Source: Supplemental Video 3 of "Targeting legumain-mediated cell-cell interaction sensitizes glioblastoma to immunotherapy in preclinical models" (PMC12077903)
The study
The authors ask what LGMN, an enzyme made by tumour-associated macrophages, does in macrophages and in glioblastoma cells, using patient single-cell RNA data, cultured cells, LGMN inhibitors, knockdown and mouse tumours.

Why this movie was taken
It belongs to a set tracking single macrophages with or without an LGMN inhibitor. From the order of the videos, this one should be mouse Raw264.7 macrophages from the RR-11a (20 nmol/L) comparison, Videos 3 and 4. The file does not say which of the pair is untreated; as the first, this is probably the control, but that is unsure. Single panel: grey, label-free Incucyte images of cells in a 96-well plate, with coloured circles and lines drawn by the TrackMate tracking software for detected objects and their reconstructed tracks. The colours are not a fluorescent marker; their code is not given. The methods state one image every 15 min over 24 h; the file has 91 frames. No clock or scale bar is visible.

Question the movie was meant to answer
How do these macrophages move over time in this condition, and how fast, for comparison with the paired movie?

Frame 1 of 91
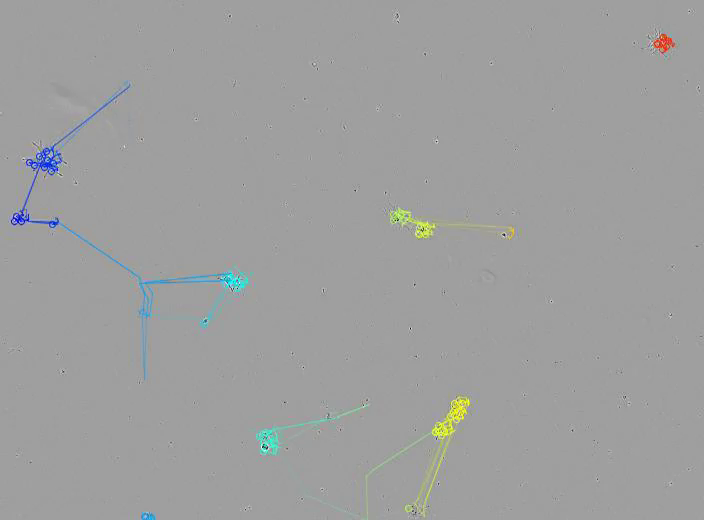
Raw264.7 cells are mouse macrophages that crawl on plastic by pushing out actin-driven protrusions, gripping the surface through integrins and pulling the cell body forward with myosin. Without an attractant gradient, such cells usually wander and turn often rather than holding a course. Legumain is an asparagine-specific protease, found mainly in lysosomes but also secreted, so it could affect motility by processing matrix or adhesion proteins or through signalling. The experiment asks whether blocking it with RR-11a changes how far and fast single macrophages move; this is probably the untreated half of the pair.

The culture is very sparse at the start. A handful of cells or small groups sit far apart on bare plastic, so crowding should hardly limit their movement. Several have fine, spiky edges, as around the isolated cell near the field's margin, which suggests attached cells with thin protrusions, though image processing could exaggerate this. The many tiny specks are probably debris.

One frame cannot show motion. Several detection circles crowd onto each cell or group, and long straight links run between separate objects, some of them only specks. Those links may be tracking jumps, so real migration must be judged from the cell bodies themselves.

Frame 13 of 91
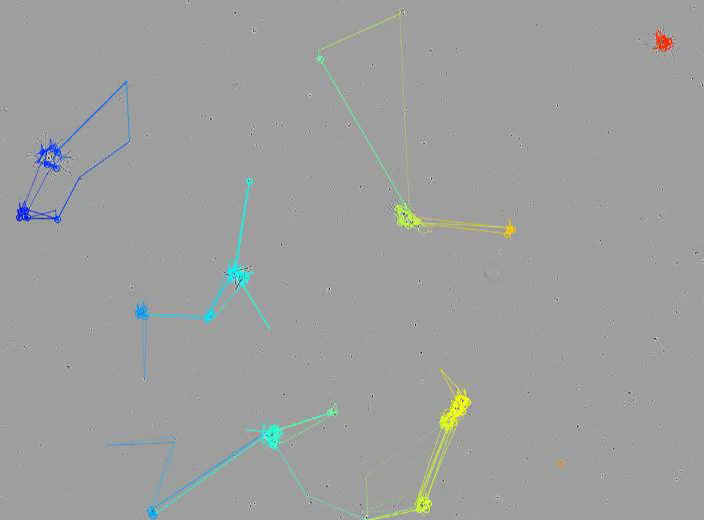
Over roughly three hours at the stated interval, the macrophages mostly hold their positions, adjusting shape and contacts instead of migrating away. Cell bodies and background specks shift slightly together, so part of the small displacement is drift of the field. The clearest real movement is in the central pair: the two cells start side by side with separate bodies, and in the second half of the interval one draws in against the other, leaving a short trail where it had been. The lower pair also looks tighter. Adhesion or a local attractant could pull neighbours together, but random crawling into contact would look the same.

The cell near the left edge has more and longer radiating spikes, consistent with continued spreading on plastic. Protrusion in many directions at once would pull it nowhere in particular, which may be why it stays put.

New long links end on specks while the cells stay behind, strengthening the view that they are tracking jumps; including them would inflate speed.

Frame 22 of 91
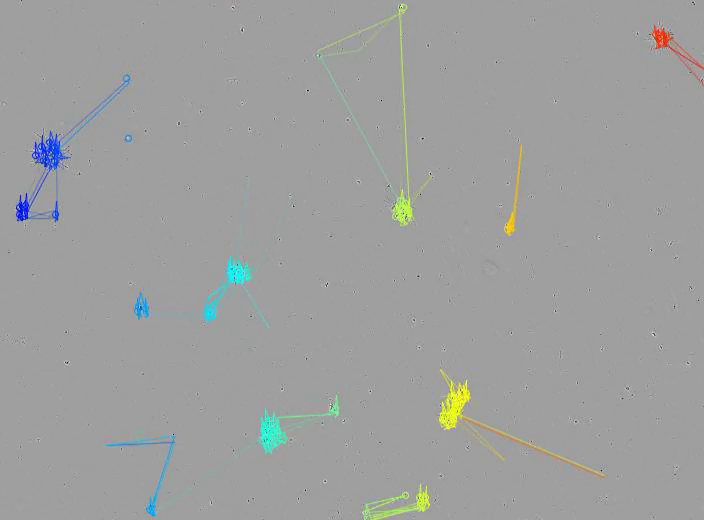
The left-central macrophages take back their protrusions over roughly another two and a quarter hours. Thin dark branches that had reached out on several sides, one of them forked, thin and are gone from view by the end of the interval, although the denser overlay could hide short remnants. A macrophage probably loses such branches when their adhesions fail to hold and the actin inside is taken apart, which makes the cell more compact without moving it.

No macrophage shows clear net migration. The central pair that drew together remains in contact, though adhesion between the cells is only one explanation. The cell near the left edge still has radiating spikes around its body, consistent with firm attachment and protrusions that pull in many directions without a dominant front.

The tracks on widely separated cells all gain similar parallel spikes, and the specks shift with them: about halfway through, the whole field jumps by roughly half a cell width and then returns. Independent crawlers would not move in step, so this is field jitter, and long links still reach bare plastic while the cells stay put. Uncorrected, both effects would inflate the measured speed.

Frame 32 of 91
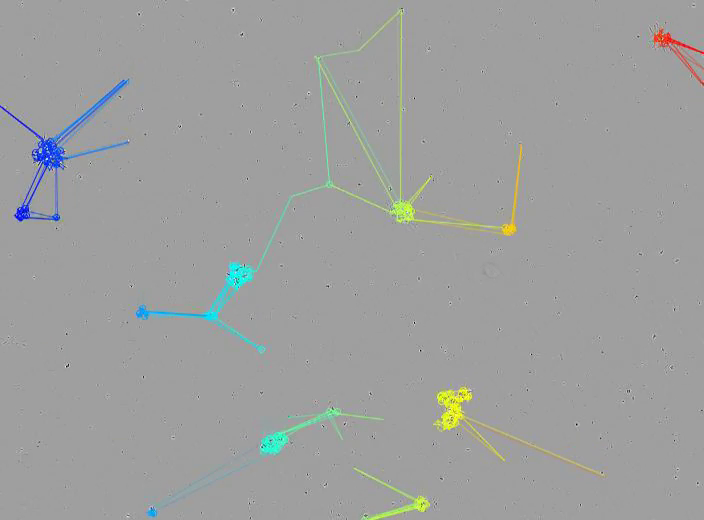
Over about another two and a half hours, the macrophages stay in place and rework their outlines and contacts, with no cell making a clear crossing of bare plastic. The widely spaced cells keep their relative positions. The group toward the lower right changes most: its detections open out from a compact clump into a broader upper part joined to a lower part. Its cells are probably spreading or shuffling against one another, though detections breaking up differently could look similar, and the overlay hides any division. The lower group left of it becomes more oblique, again a local rearrangement.

The parallel spikes fade from all tracks together while the cells stay put. This supports field jitter, now subsided, and shows how little crawling lay beneath it. Links now join separate cells although no body travels between them, so even cell-to-cell tracks can be false. Low motility is the safest reading, but without the paired movie it says nothing yet about legumain.

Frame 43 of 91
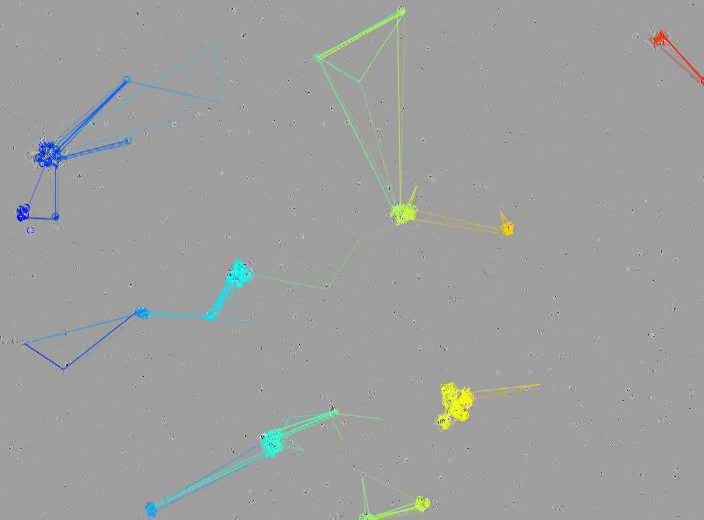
The macrophages still do not disperse, and the main activity is local rearrangement within the lower-right group. Over about two and three-quarter hours its broad upper part draws in, the middle fills and bulges on one side, and the lowest member becomes a more distinct round body. This builds step by step in the detections themselves while the isolated cells hold position, so it supports real shuffling over field jitter. Protrusion and retraction against neighbours, with adhesion limiting escape, would probably produce this, but crawling without net direction would too. The overlay hides any division.

The lower-middle group also changes from an oblique to a more compact, upright cluster, without leaving its place. In the last frame a bright, rounded body sits on its margin. Cells round up like this before dividing, but a loosely attached or floating cell would look the same, so this is no more than a hint of division.

A new loop near the left runs between specks while its cell stays put, so long links still do not represent migration.

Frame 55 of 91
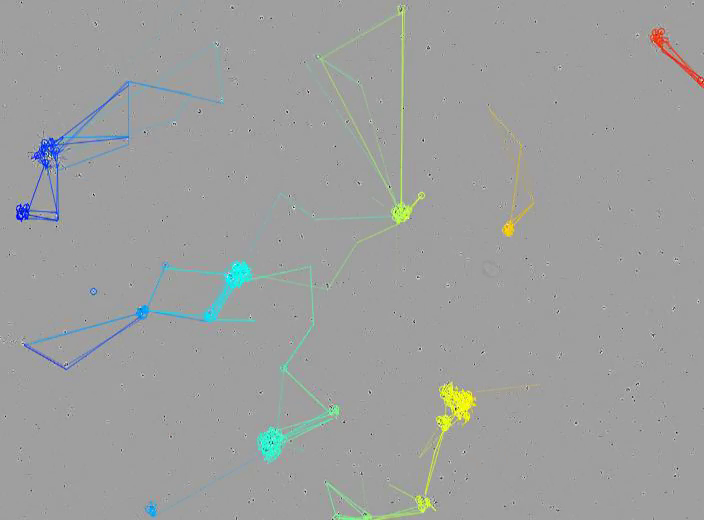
The macrophages remain settled over these three hours, with local reshaping rather than dispersal. The isolated cells keep their positions, and the cell near the left edge still carries radiating spikes, consistent with adhesion and protrusion without a lasting front. In the lower-right group, the outlined region broadens on one side while its lowest member stays close but becomes more distinct. Neighbouring cells are probably shuffling or loosening contacts, though the overlay cannot exclude division or altered detection.

A zigzag route seems to carry a cell from the upper-central macrophage toward the lower-middle group, but its detections land on specks in successive large steps and no cell body follows.

Parts of that route appear before the detection circle reaches them. The tracks therefore show upcoming as well as past positions, reaching about two hours either way, and only the circles and the cell bodies tell where a cell is at this moment. Low net motility still fits the steady cell positions.

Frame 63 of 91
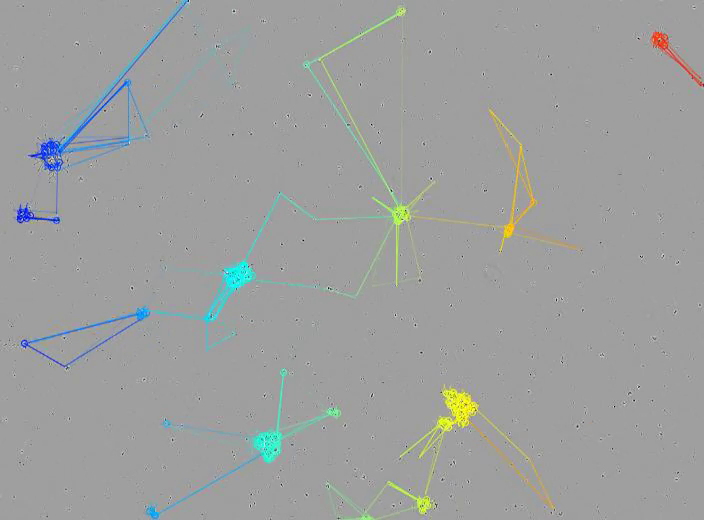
The macrophages spend these two hours anchored, with no cell crossing open plastic. This fits balanced, unpolarised protrusion and adhesion, though those forces are not visible here. The upper part of the lower-right group becomes slightly more compact and filled in. The lower-middle group barely changes in size during the interval, but its tracked area is now about twice that of the first two hours. Neighbours may be shifting against one another, but changing detections could do the same.

The upper-central macrophage gains a star of straight links, one reaching the cell to its right, while its body stays put. These are probably detections hopping between the cell and specks, not protrusions or exploratory crawling. The earlier zigzag route meanwhile vanishes without any cell having moved along it.

In culture, Raw264.7 cells typically divide within about a day. By now, over 15 hours in, some groups may contain daughters that stayed together, which would fit the slow enlargement, but the overlay hides cell number. Division could therefore add to the local reshaping I attributed mainly to shuffling.

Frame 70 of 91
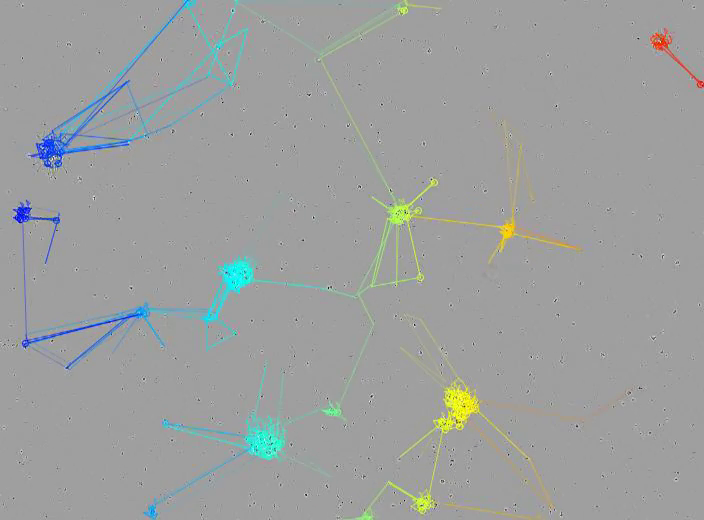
The lower-middle group begins to cover more plastic in this interval of roughly an hour and three-quarters. Its tracked area grows by about half, while the upper-central, right-hand and lower left-edge cells keep their size, so a shift of the whole field cannot be the main cause. Cells within the group are probably flattening or loosening their contacts, perhaps with new daughters among them, but the overlay hides cell number. The upward spikes above it are partly jitter, since weaker parallel ones appear on distant cells. They also partly mark places the detections have yet to reach, because the tracks run ahead of the cells.

In the lower-right group, the upper part becomes rounder and sits closer to its lower neighbours, with only a small gain in area, possibly through local shuffling.

No macrophage leaves its site or crosses to a neighbour. Persistent migration would need one protrusive front to win out while adhesions at the rear release, and no cell body clearly shows that outcome yet. New links join the upper-central macrophage to specks and toward a small object near the lower-middle group, without a body travelling along them.

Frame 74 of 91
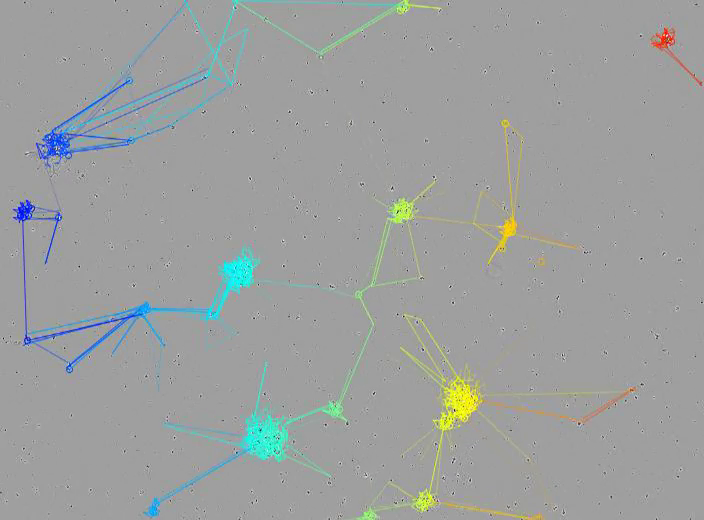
The spiky macrophage near the left edge starts to move during this hour. Its body slides a small fraction of its width away from its lower neighbour and from the field's edge, and the radial spikes on the side it leaves stay on the plastic as fine fibres. Migrating cells elsewhere leave such retraction fibres where the rear lets go of the surface more slowly than the body advances [PMC9786993]. One front has probably begun to win over the others, though actin and adhesions are not visible. Widely separated cells also shift slightly together, which is stage or registration movement, but this cell moves relative to its own footprint and to the steady cell below it.

The lower-middle group keeps enlarging, by more than half in tracked area within the hour, and the lower-right group by about a fifth. That is fast for division alone, so spreading or loosening probably contributes. The tracks run up to about two hours ahead, so part of the gain may belong to positions not yet reached.

The detection below the upper-central macrophage hops along specks toward the small object beside the lower-middle group, while the macrophage itself stays behind. The path resembles the earlier zigzag, supporting the idea that fixed debris offers repeated stepping stones for false links.

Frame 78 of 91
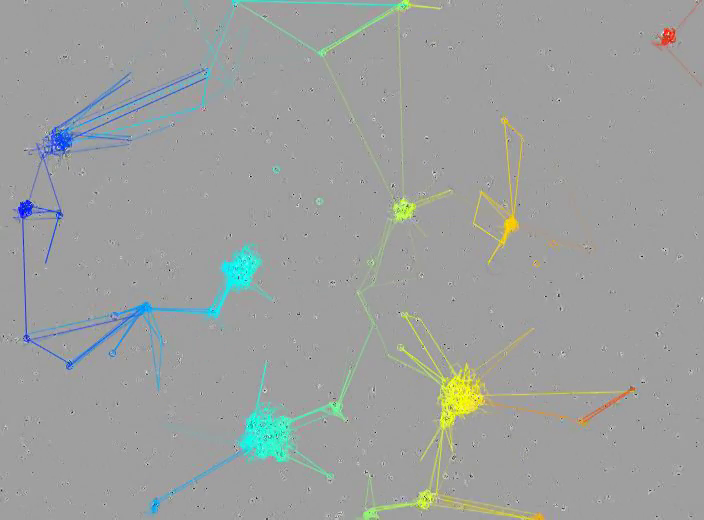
The left-edge macrophage carries on away from its old site during this hour. Its body now lies to one side of the patch of radial fibres it made while stationary, and a thin trailing strand still joins it to the far edge of that patch. A rear that stays attached while the front advances would stretch into such a strand, so incomplete release of adhesions is probably what slows it. The cell below it has not moved, so this is not the field shifting.

The lower-middle and lower-right groups go on enlarging, each by about a third in tracked area, while the upper-central and right-hand cells do not. They probably contain several cells that are spreading apart over the plastic, with daughters possibly adding to the area, but shuffling and division remain hidden. The field still jitters by several pixels between frames, too little to explain a gain of this size.

The detection travelling below the upper-central macrophage reaches the small object beside the lower-middle group early on, yet no body arrives. Later detections land on specks around the lower-right group and on otherwise empty plastic, again without cells leaving. Speeds that include these hops would describe the tracking rather than macrophage motility.

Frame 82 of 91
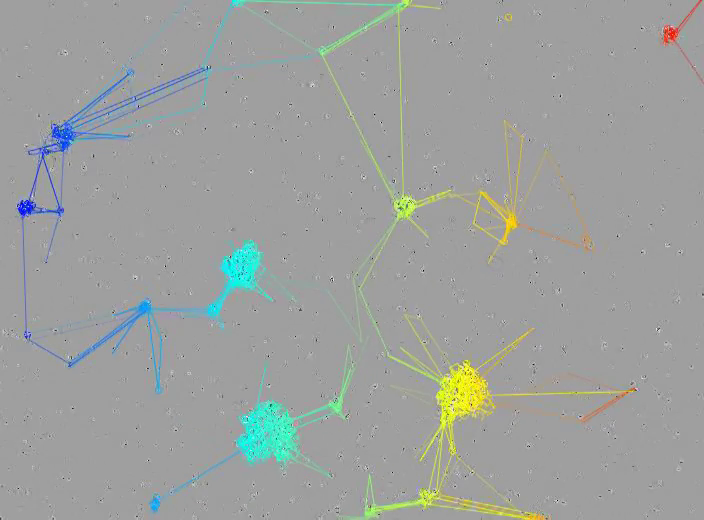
The left-edge macrophage has drawn clear of its original footprint, and its trailing strand is now long and thin, with detections strung along it to the tip. The fine fibres left on the plastic stay where the cell used to be. This is the one isolated cell that shows clear front-rear polarity at this stage, with the body ahead and an anchored tail behind, and even it advances only slowly.

The two lower groups enlarge by about another quarter, and the lower-middle one fills out to a rounder outline. The field jitters as much as before, so the enlargement is not an effect of steadier imaging. The cells are really covering more plastic, through spreading or probably added daughter cells that stay together, and the left-central group grows as well. The overlay still hides cell number and any division.

The upper-central macrophage's tracks round up into a compact ring around its body, as expected of an attached cell whose protrusions do not settle into one lasting front. Its links now run to both the lower-right group and the cell to its right, while the branch toward the small object fades. That switching happens without this cell changing place, so it reports new detection assignments and not a change of course.

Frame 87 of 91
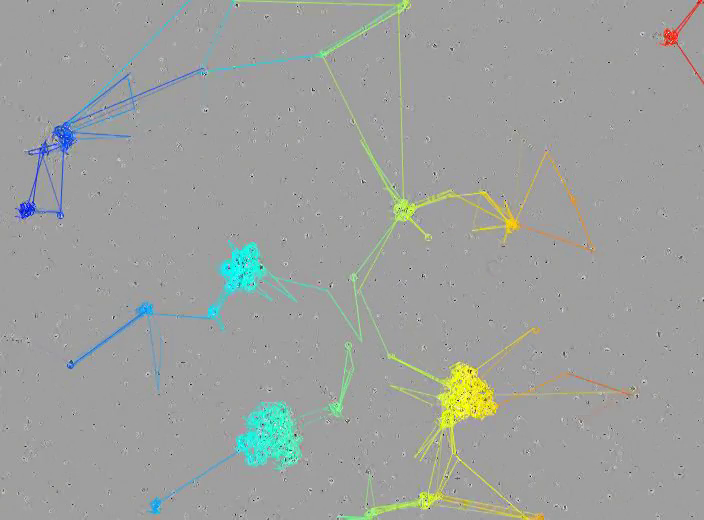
The left-edge macrophage holds its new position beside its old footprint, with the trailing strand still attached at its far end. A tail that has not let go after more than an hour suggests that its adhesions release slowly, which would limit how far the cell can travel.

The multicellular groups enlarge more slowly over this hour and a quarter and mainly adjust their outlines. The lower-middle group develops a notch in its lower edge early on, which persists and leaves two lobes, the one nearer the lower-right group reaching slightly further down. The left-central group is also lobed. Neighbouring cells or daughters spreading side by side could produce such outlines, but no division or separation is visible, and the lobes may only mark where detections cluster. The lower-right group keeps its broad upper part, and its lower lobe merges more into it, so its members have not dispersed.

The detections between the upper-central macrophage and these groups appear on one speck and then another without a body travelling. Near the end the tracks have few upcoming positions left to draw, which probably trims stray links and fringes and makes the outlines a closer record of where the cells are.

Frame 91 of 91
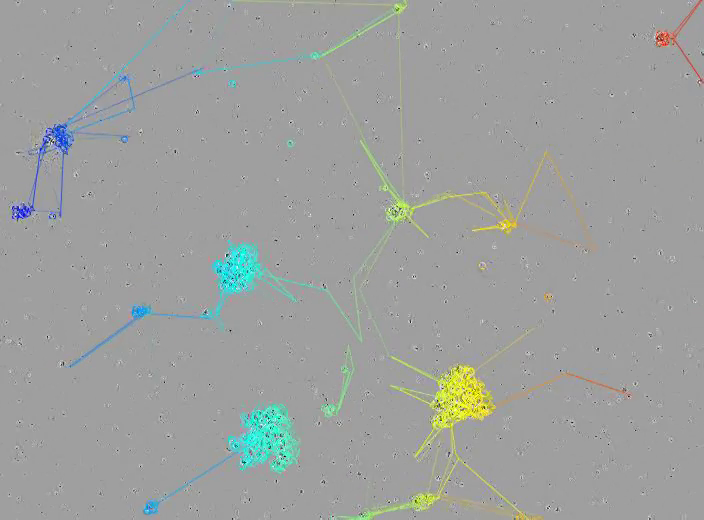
The macrophages end the roughly 23-hour recording with three enlarged groups and one cell that has changed place. The left-edge macrophage now lies about one body width from where it stood before it set off, with its old fibres and a fading strand still marking the plastic behind it. The other isolated cells have kept their sites and no body crosses open plastic in this last hour. Isolated cells across the field shift slightly in the same direction, mostly in the final step, while older link lines stay put, so that part is field movement.

The left-central and both lower groups hold many packed detections over broad areas, although few upcoming positions are left to draw, while the other cells remain small. These groups probably contain several cells, perhaps daughters that stayed together and spread, but one cell can give several detections and no division is visible. The lower-middle group's notch looks deeper, which may only reflect fewer tracks filling it. Unlinked detections on specks confirm that debris is being counted.

Overall, these macrophages mostly remodel locally, and slow rear release probably limits the one that moves. Any legumain effect needs the paired movie and tracks freed of jitter and false links.

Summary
Raw264.7 macrophages crawl by pushing out actin protrusions, gripping the plastic and releasing the rear; without one lasting front, these forces largely cancel. Here, most widely spaced cells stayed near their sites for about 22.5 h (frame numbers at 15 min intervals). In the first three hours, two neighbours in the upper centre drew together into one compact cluster. Over the next two hours, the left-central cells took back their branched protrusions.

Two changes stand out later. From about 17 h, the spiky left-edge macrophage moved about one body width, leaving fine fibres and a trailing strand at its old site. Meanwhile, three groups grew. The left-central and lower-middle groups had roughly doubled in tracked area, or a little more, by about 15 h. The lower-middle group then grew about fourfold, the lower-right group about two and a half times and the left-central group nearly twofold, while other sites stayed small. Field jitter of a few pixels cannot explain this. Division with daughters staying together is probable, with spreading adding to it; the overlay hides cell number.

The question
The movie answers partly. After removing field movement, most isolated cells end within a few pixels of where they began, so net displacement is far below a cell width. The exceptions are the upper-central pair and the left-edge cell.

Speed cannot be read reliably. There is no scale bar, one cell yields several detections, and tracks jump to specks, which grow several-fold in number. The tracks also draw positions about two hours ahead and behind. Real travel looks different: in the paired movie, one cell crosses many body widths of plastic in about three hours, its body carrying a bundle of parallel tracks. Groups enlarge there too. This is probably the control, but one field of each and unknown labels cannot show a legumain effect.

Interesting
1. Three groups enlarged late while the upper-central and far upper-right cells did not. A fourfold gain within about seven hours, as in the lower-middle group, is too fast for division alone, so cells probably also flattened or moved apart. I am fairly confident of the enlargement, moderately of its causes. Raw images with a nuclear label and EdU would separate these, with and without RR-11a.

2. The upper-central pair became one compact cluster that never enlarged. Stable adhesion, engulfment of a dying neighbour, fusion or loss of one cell could explain this. I am fairly sure the pair came together, but unsure how. Mixed membrane labels, a nuclear label and a death dye would distinguish them.

3. The left-edge cell stood still for about 17 h with spikes all round, then moved and stayed tethered by a strand. In other cells, migration leaves such retraction fibres on the dish [PMC9786993]. Rear adhesion may therefore limit how far these macrophages travel. I am confident of the move, less so of the cause. Labelled adhesions and actin would show whether RR-11a alters rear release.

